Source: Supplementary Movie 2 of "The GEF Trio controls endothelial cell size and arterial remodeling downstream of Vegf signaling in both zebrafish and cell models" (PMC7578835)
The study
The authors use zebrafish embryos and cultured human endothelial cells to study what sets the diameter of arteries, and the part played by Vegf signalling. In embryos they alter Vegf availability through Flt1, a decoy receptor that binds Vegf, and its other ligands such as Plgf.

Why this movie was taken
To examine blood perfusion of trunk vessels in a living, anaesthetised plgf-musc embryo at 2 days post fertilization. This transgenic line overexpresses plgf in the somite muscle; a separate movie shows a wild-type embryo. The view is a single panel of greyscale transmitted light in one sagittal plane, with no fluorescent marker shown; red blood cells are seen by their own contrast. Anterior is to the right, dorsal is up. Printed labels mark vISV (venous intersegmental vessel), aISV (arterial intersegmental vessel) and DA (dorsal aorta). The rate is given as 25 frames per second (methods: 40 ms exposure); no clock is printed. Scale bar 50 µm.

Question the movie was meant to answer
Is there red blood cell movement in the labelled trunk vessels of this embryo, and if so, what is it like in each?

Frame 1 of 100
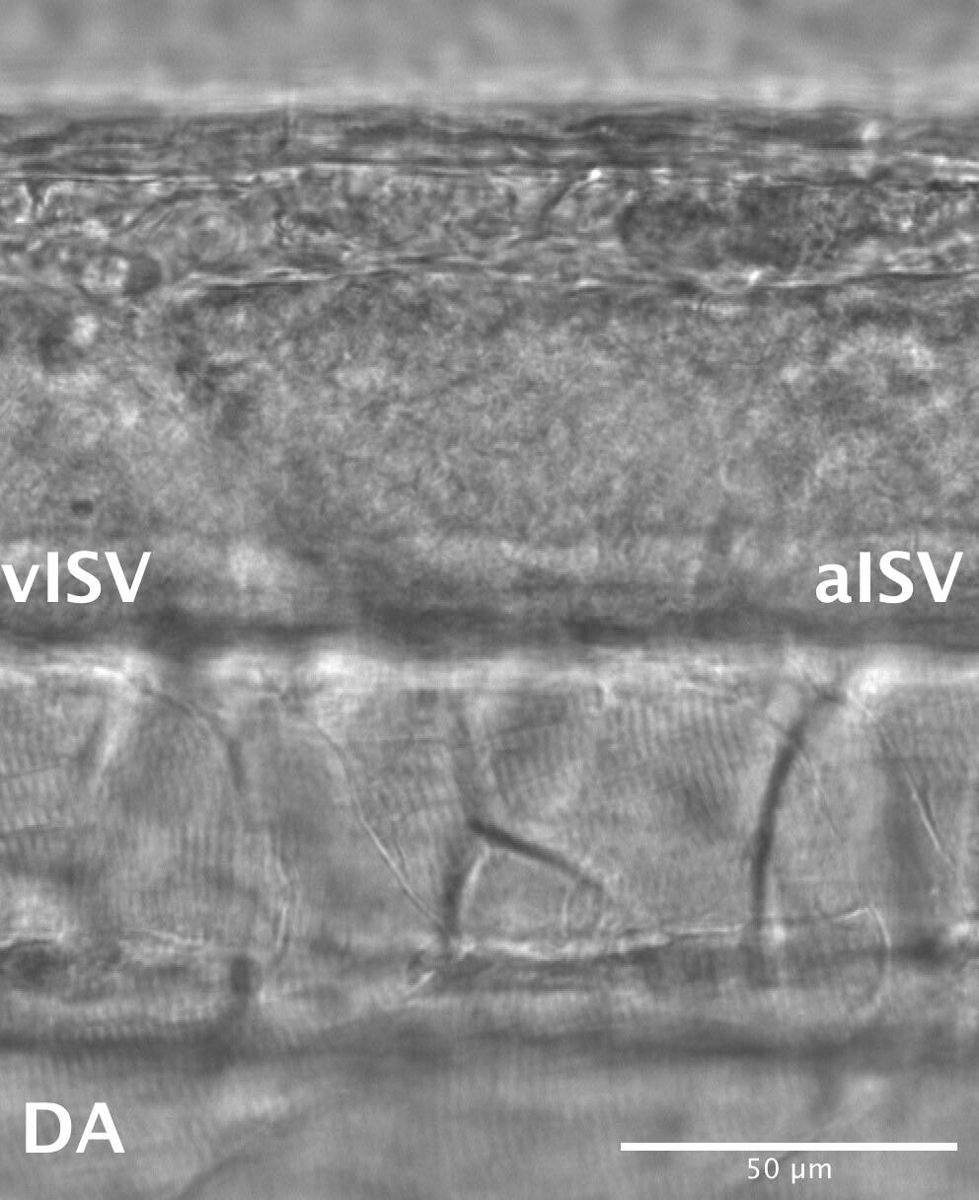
The trunk circulation here is a short loop. In zebrafish, the heart drives blood along the dorsal aorta (DA) beneath the notochord, arterial intersegmental vessels (aISVs) carry it dorsally between the somites, a dorsal longitudinal vessel collects it, and venous intersegmental vessels (vISVs) return it to the cardinal vein. The endothelial lining sets each tube's diameter and is tuned by Vegf. Flt1 normally mops up Vegf; because this embryo's muscle overproduces Plgf, which also binds Flt1, more Vegf should stay free for its signalling receptor. The movie asks whether vessels grown under that condition carry red blood cells.

The trunk is well formed: the somite muscle shows regular sarcomere striations, and granular tissue dorsal to the notochord is probably spinal cord. Arched thin edges in the ventral half are probably borders of notochord cells lying in or near the plane, so I would not read them, or the darker curved strands, as vessels on shape alone. The labels place a vISV toward the tail, an aISV toward the head and the DA most ventrally, but I cannot trace a clear lumen or single out red cells in any of them. One still frame cannot separate flowing from stationary blood, so perfusion remains open until cells shift between 40 ms frames.

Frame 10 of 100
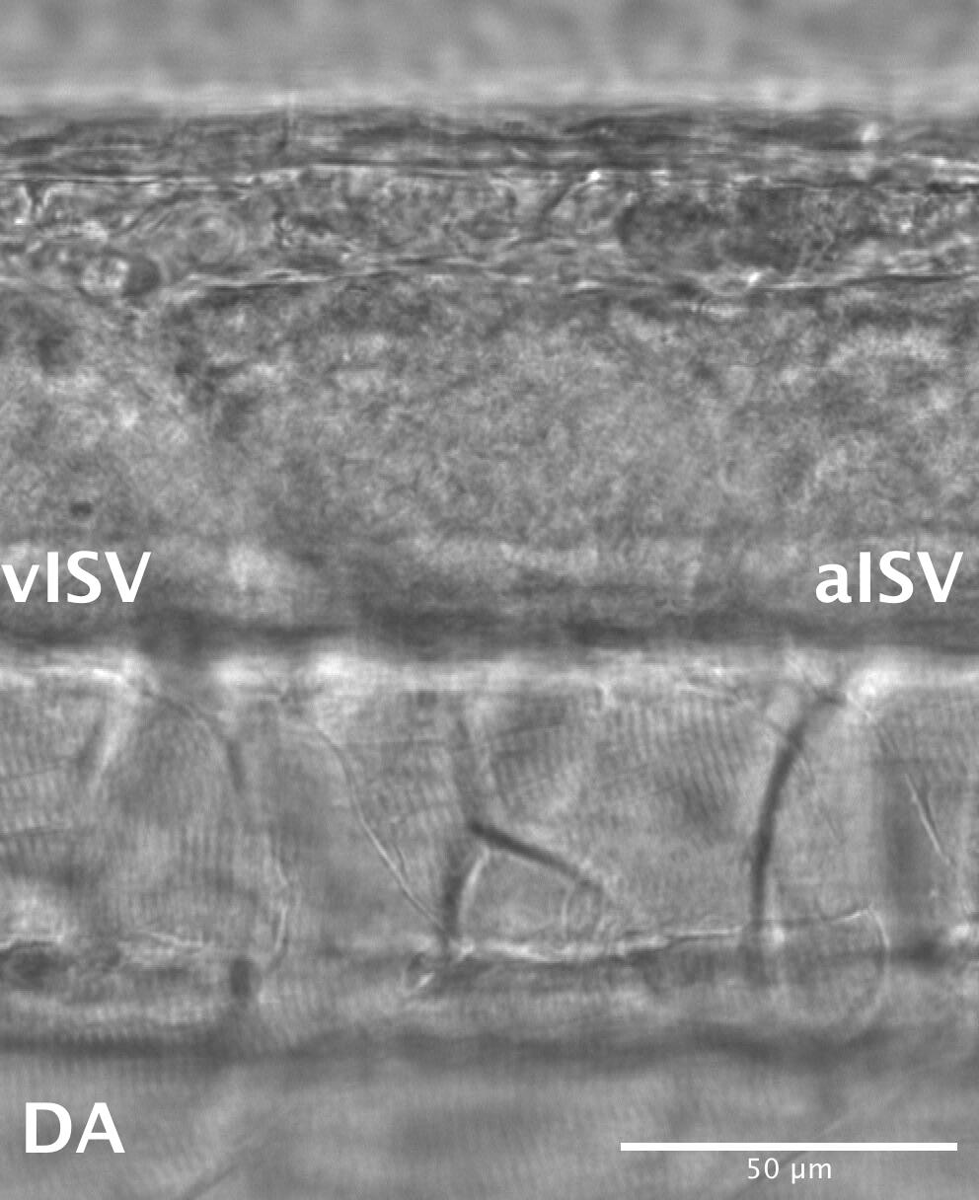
Blood is racing round the whole loop, so the circuit is open and driven by the heart. Inside the dorsal aorta, soft patches, probably slightly out-of-focus red cells, are displaced tailward; where they can be matched between exposures they move at about 400–500 µm/s, falling to about 250 µm/s by the end. The muscle striations around them stay fixed.

The aISV is feeding the loop. Two bright cells climb its dorsal half, beside the spinal cord, at roughly 200–250 µm/s and turn tailward into the dorsal longitudinal vessel, while a faint arc and dark smear in its ventral half, two more cells, climb away and leave that stretch empty.

The vISV is draining. A refractile cell reaches its dorsal end from the tailward side, moving headward at only about 50 µm/s at first, then drops ventrally beside the spinal cord near 280 µm/s. So the vein also collects from the dorsal vessel on its tail side, and flow there speeds up after the aISV is already fast.

The curved dark strands and arched edges in the ventral half hold their position and texture, so the strands at least are not flowing vessels.

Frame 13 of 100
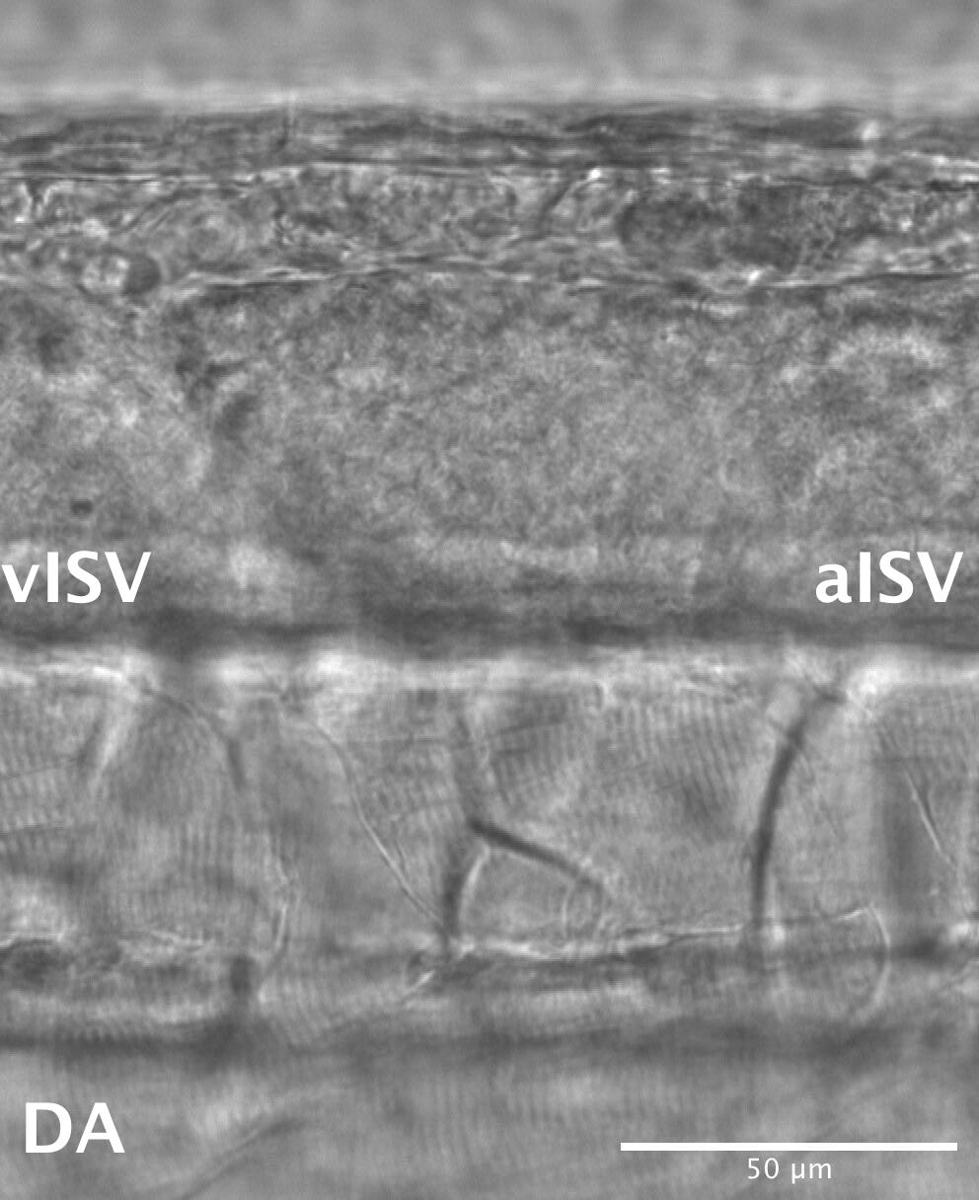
The whole loop is now slowing together, as expected late in a heartbeat when the heart stops pushing. In the dorsal aorta the tailward shift between 40 ms exposures falls from about 270 to about 75 µm/s, slow enough for the same patches to be recognised in successive frames. The muscle striations just dorsal to it stay in register, so this is not the trunk twitching. The aortic roof also changes in shading, which could be cells sliding under it or slight movement of the wall.

The aISV does carry cells in this interval: one rises through its dorsal half, beside the spinal cord, and rounds the bend into the dorsal longitudinal vessel behind two others, all at about 100 µm/s. They continue tailward along the dorsal edge of the spinal cord.

Two cells farther along leave this vessel and turn down into the vISV at roughly 120 µm/s, which accounts for the dark and bright contrast strengthening in its dorsal part. Flow is therefore continuous from artery to vein, with similar speeds along the dorsal part of the loop.

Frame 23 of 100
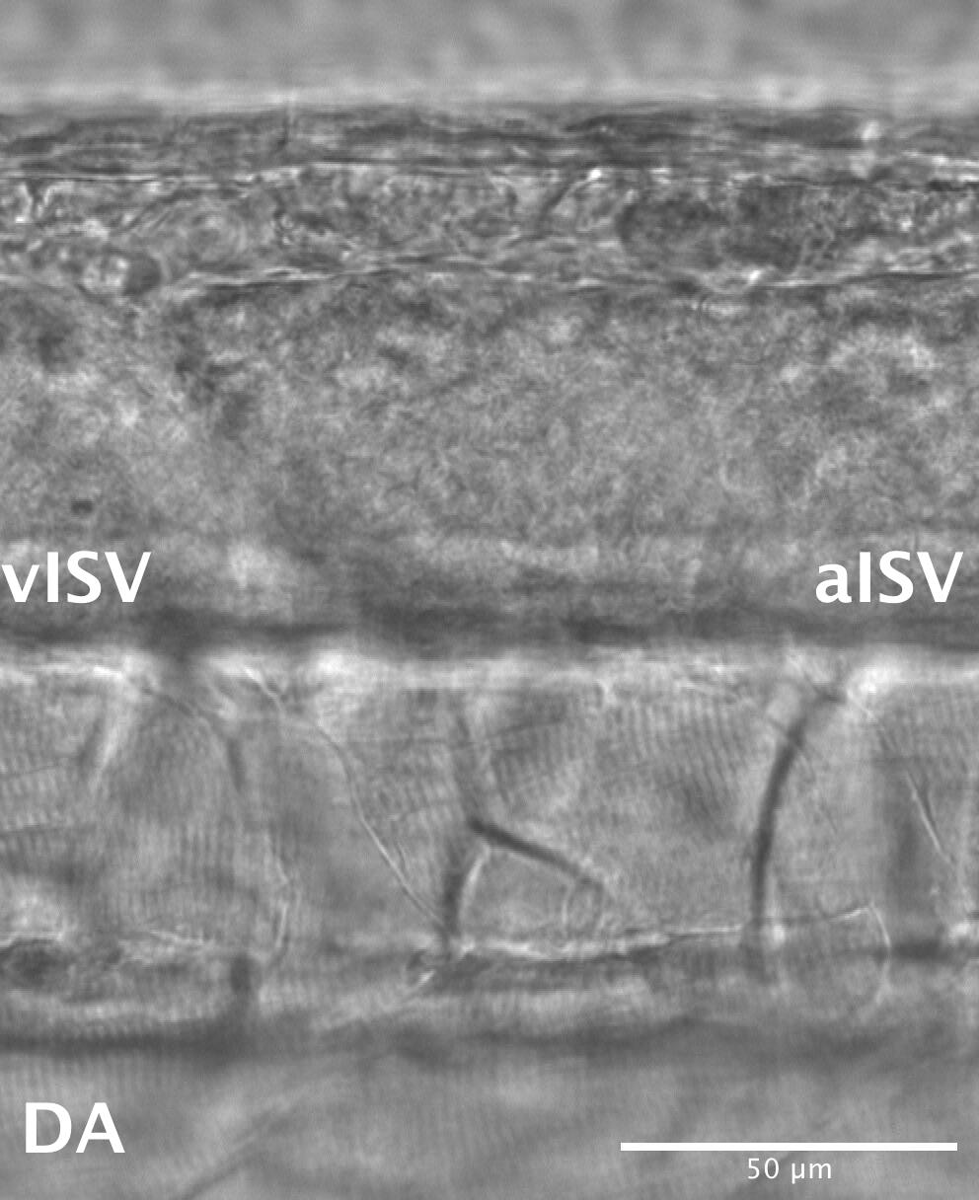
The aorta now pauses between heartbeats while the smaller vessels keep moving. For about 0.28 s the patches in the dorsal aorta hold almost the same position, shifting by no more than about 10 µm/s, and then creep tailward again, reaching near 90 µm/s by the end. Pressure stored in the stretched vessels probably keeps the rest of the loop flowing, though nothing here measures it.

The aISV takes up a red cell during this pause: a faint rounded profile climbs through its ventral half at about 50 µm/s. An oval profile with it at the aortic roof is probably another cell at the mouth of the vessel.

Along the dorsal edge of the spinal cord, a bright spot advances tailward at about 50 µm/s and a second follows at 30–40 µm/s, probably in the dorsal longitudinal vessel. In the vISV, two cells descend beside the spinal cord, slowing from about 125 to 50 µm/s, and dark contrast then forms at the dorsal notochord border as they cross it.

A ring-like profile about 7 µm across at the aortic roof sinks slowly below the vISV. It is probably a cell that has come down that vein and is passing beside the aorta.

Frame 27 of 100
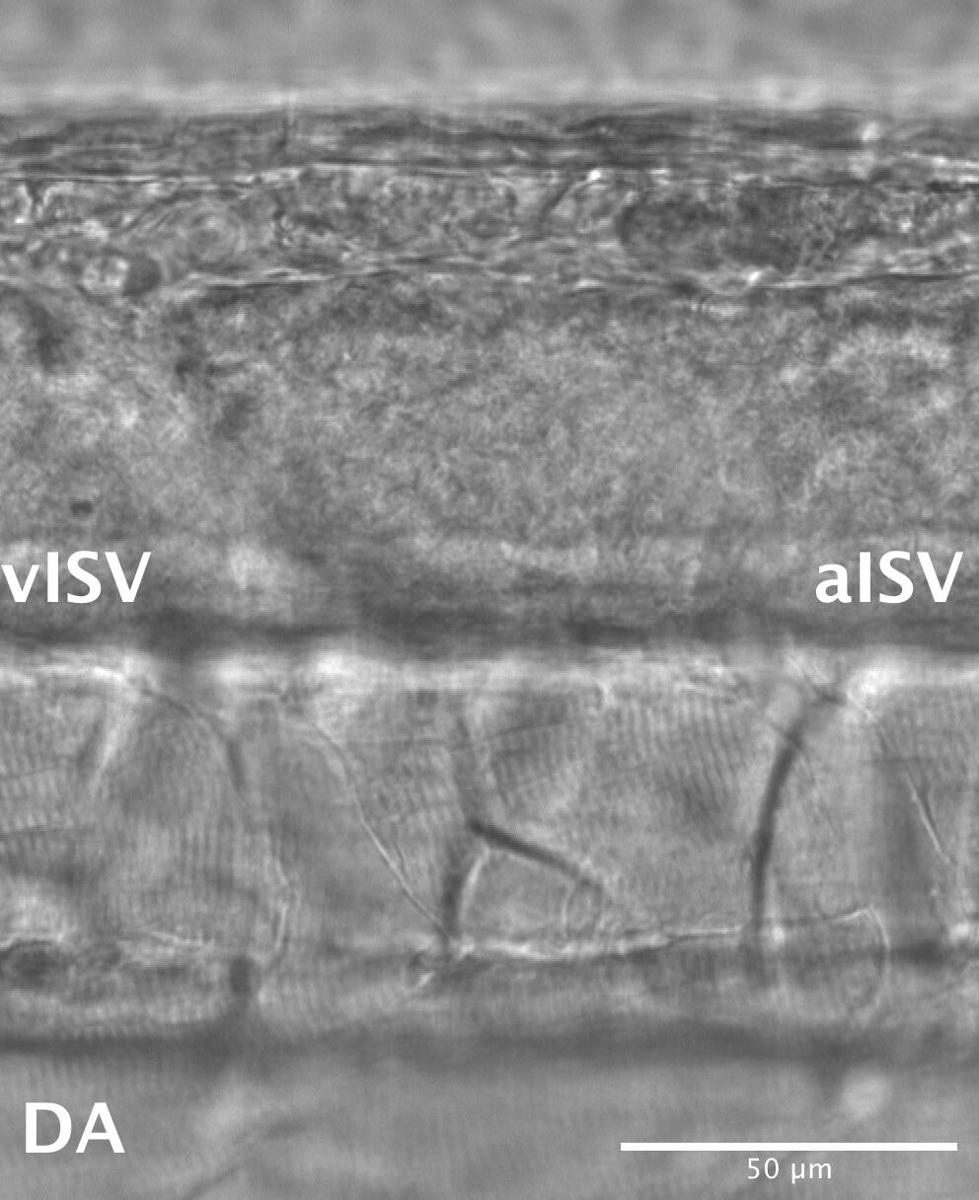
The next heartbeat is arriving, and the whole loop accelerates. In the dorsal aorta the tailward shift rises from about 240 to more than 350 µm/s between exposures, and patches that had been recognisable are replaced from one exposure to the next. A soft bright patch toward the head appears in about the same place in the last few exposures, but with blood outrunning the sampling it need not be one slow cell.

On the vISV side, the dark, fine-edged cell at the dorsal notochord border speeds up from tens of micrometres per second to about 150 µm/s as it heads ventrally, toward the cardinal vein.

Both spots along the dorsal edge of the spinal cord now sweep tailward. The slower follower was not stalled: it starts at about 60–70 µm/s and exceeds 200 µm/s within 0.16 s. At the arterial end, cells stretched into streaks by their speed rise through the ventral aISV, and the first reaches its dorsal half by the end. Aorta, artery, connecting vessel and vein speeding up within about 0.1–0.2 s of one another is best explained by a shared pressure pulse.

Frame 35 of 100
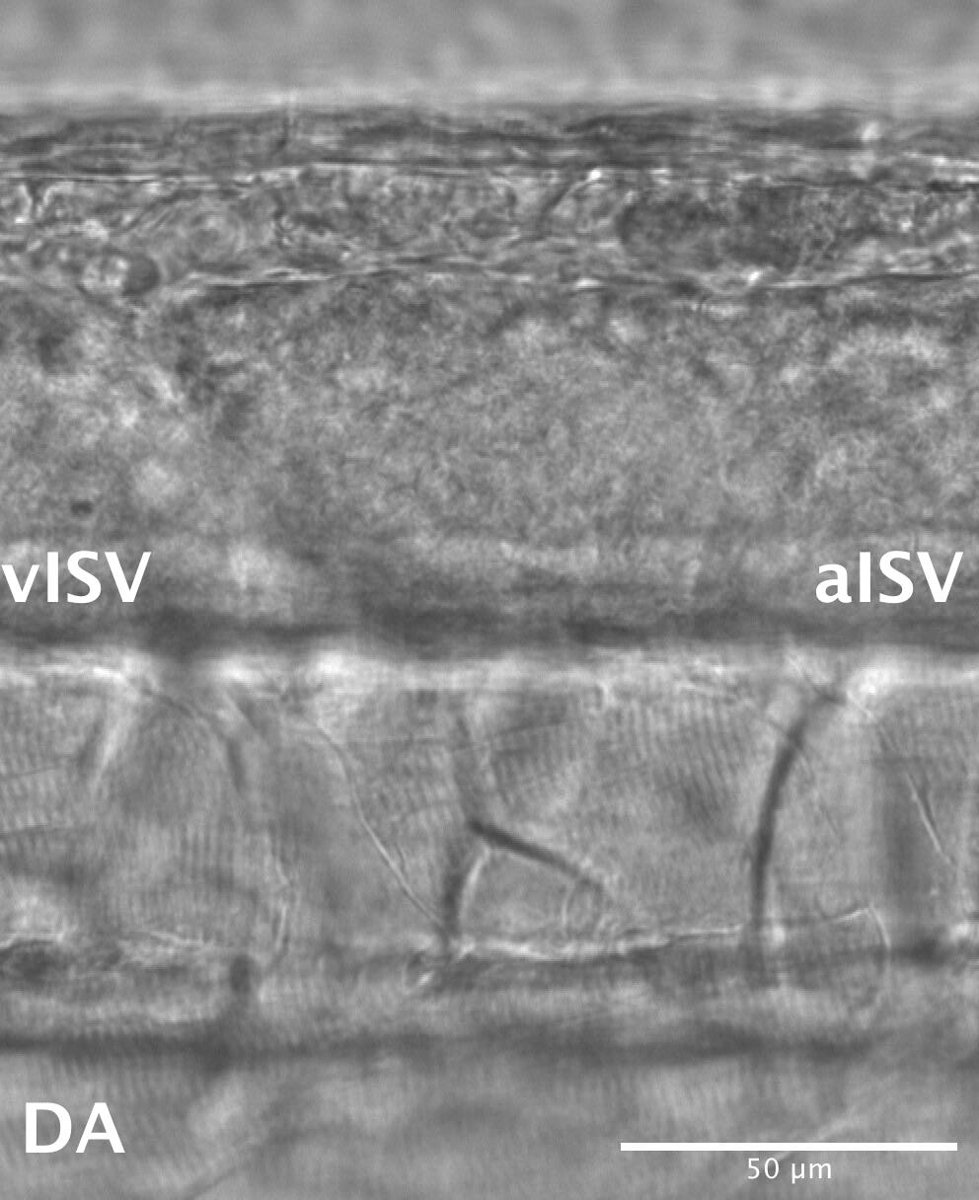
This beat now peaks and dies away. The dorsal aorta runs tailward at around 500 µm/s for the first 0.12–0.16 s, then slows steadily to about 60 µm/s by the end, so the order here is fast and then slow.

The aISV delivers a string of red cells during the fast phase. They pass through its dorsal half at up to about 300 µm/s, smeared into streaks by the 40 ms exposure, and become separate rounded cells near 100 µm/s as they slow. The leading ones have already turned tailward beneath the dorsal edge of the spinal cord, so the spots there are newly arrived cells, not a fixed structure.

The vISV is draining ventrally, and from two sides. Streaks arriving from the aISV side drop down it first. Other cells come headward along the dorsal vessel from the tail side and turn into it; the first of these descends beside the spinal cord by about 15 µm in the last 0.12 s (near 130 µm/s). Joining flows would let one vein drain more blood than a single neighbouring artery supplies.

Dark and outlined profiles at the aortic roof below the vISV are probably cells reaching its foot, on the way to the cardinal vein.

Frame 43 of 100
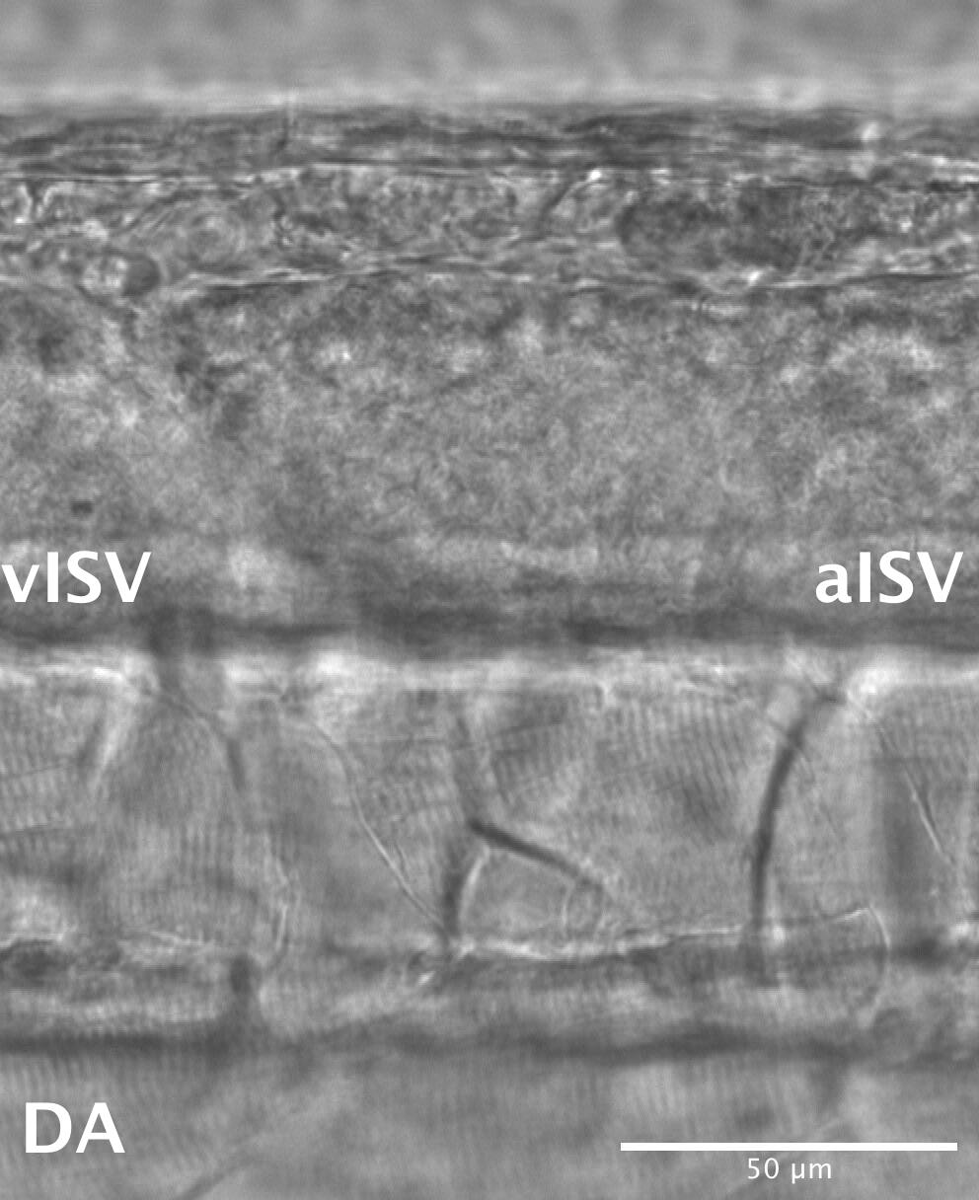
The aorta has paused again, about 0.88 s after the previous pause, while red cells continue through every other part of the loop. From about the second exposure onward the aortic patches hardly move, and they begin to creep tailward only at the end. Two matching pauses point to a heart rate near 68 beats per minute.

Without the smear of fast flow, the return path appears as a procession. The leading cell beneath the dorsal edge of the spinal cord covers about 28 µm tailward in 0.32 s (near 90 µm/s), slowing as it goes, with three more strung out behind it. They were fed by the aISV: one cell is still climbing its dorsal half and rounding the bend, at about 65–70 µm/s.

In the vISV, three cells that entered from the tail side descend one behind another beside the spinal cord at roughly 100 µm/s, then slow. Dark, streak-like contrast at the dorsal notochord border at the end marks the first of them crossing toward the cardinal vein. Flow in these vessels falls with the pulse but does not stop, unlike flow in the aorta.

